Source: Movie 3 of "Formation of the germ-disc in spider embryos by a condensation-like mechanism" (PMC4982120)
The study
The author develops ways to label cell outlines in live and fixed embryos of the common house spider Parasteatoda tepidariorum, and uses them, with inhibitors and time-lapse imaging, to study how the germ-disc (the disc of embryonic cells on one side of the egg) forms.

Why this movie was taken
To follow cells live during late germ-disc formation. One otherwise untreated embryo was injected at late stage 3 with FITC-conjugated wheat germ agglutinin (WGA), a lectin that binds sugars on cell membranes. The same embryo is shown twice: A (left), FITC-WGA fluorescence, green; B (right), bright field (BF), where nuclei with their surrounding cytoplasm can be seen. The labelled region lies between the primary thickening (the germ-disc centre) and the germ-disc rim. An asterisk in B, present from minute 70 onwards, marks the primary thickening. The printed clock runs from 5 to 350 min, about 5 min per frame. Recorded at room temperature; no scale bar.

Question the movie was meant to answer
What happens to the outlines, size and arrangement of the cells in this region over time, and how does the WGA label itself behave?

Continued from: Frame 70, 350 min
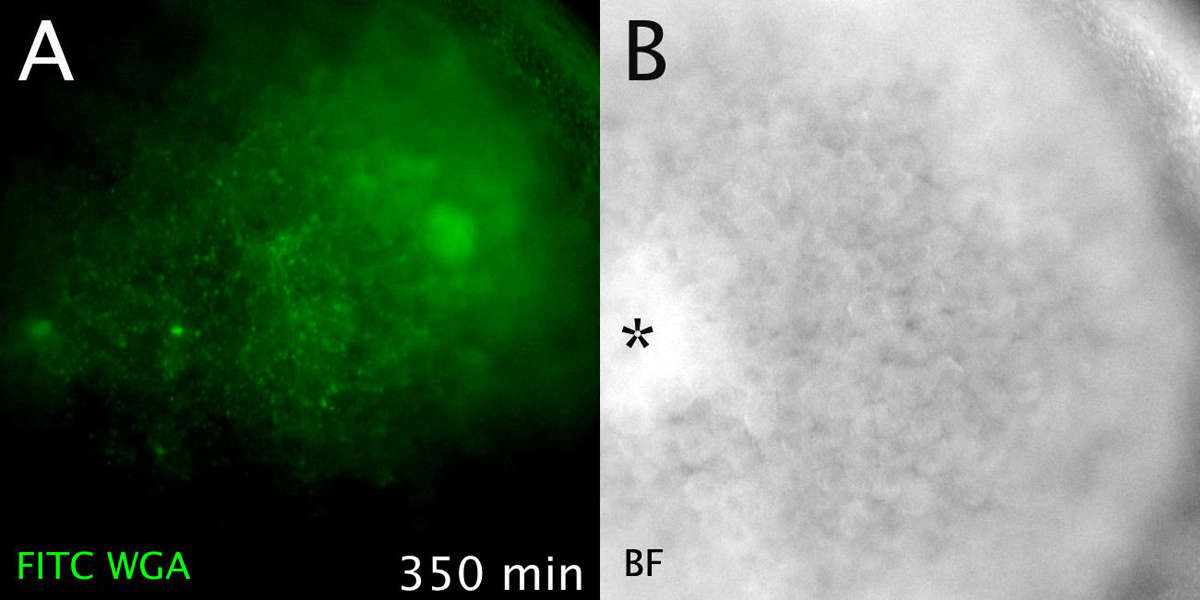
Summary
Embryonic cells of the spider condense into the germ-disc on top of a large yolk mass. At 5 min they tile the surface as broad polygons outlined by WGA, each with a pale island of cytoplasm around its nucleus and dark, probably yolk-rich gaps between islands; one is caught in cytokinesis. WGA puncta multiply by 25 min, borders break from about 35 min, and roughly half their length remains traceable at 50 min and a third at 80 min. The sheet shrinks in both directions: the tracked patch falls to about 88% of its starting projected area by 50 min, 71% by 80 min, 56% by 115 min, 48% by 160 min and 44% by 205 min, then stays nearly constant to 350 min. Scattered cells divide throughout, most clearly before 110 min, turning grey and mottled, showing two nuclei and resolving into smaller rounded cells; similar but less certain events accompany later local clefts. The cells probably shrink by losing yolk and through actin-based tension, as the study's other movies suggest, but this movie tests no mechanism. Embryo drift adds to the motion, and falling bright-field contrast exaggerates the closure.

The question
The movie answers most of it. WGA changes from continuous outlines (5 min) to puncta (80 min) and never redraws borders by 350 min. Uptake into vesicles is the best reading, but surface clustering is not excluded, and many corner spots stay in place until about 50 min. Cells keep most of their neighbours while the area per patch more than halves, so the tightening is mainly each cell reducing its exposed surface rather than rearrangement. Divisions are few and unsynchronised. Individual cell areas cannot be measured once the outlines are lost, the late divisions are uncertain, and late neighbour exchange could be missed.

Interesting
First, WGA puncta appear before the fastest compaction (50–115 min, about a third of the area per hour). Cells may retrieve membrane as their surface shrinks, or cross-linking by the lectin may itself trigger uptake. Confidence in the order is high, in a link low. Test: follow membrane-GFP without lectin, block dynamin, and co-label endosomes.

Second, cells keep dividing while the sheet contracts. The first new border seen carries little WGA, as expected of fresh membrane, and later clefts often open around mottled or newly small cells, so brief gaps may mark rounding rather than failed adhesion. Confidence is high for the divisions before 110 min, moderate to low afterwards. Test: track nuclear and membrane reporters, and stain phospho-histone H3.

Third, the diffuse bright body near the rim stays fixed while cells beside it slide by about two-thirds of a cell width toward the thickening in the first 50 min. It therefore does not belong to the moving sheet and is probably dye at the injection site; a similar fixed spot appears in the study's dextran movie. The slow late shift of the WGA clump toward it matches drift of the whole sheet, not convergence. Confidence is high that it is a poor landmark, low about its identity. Test: take a depth series through it.

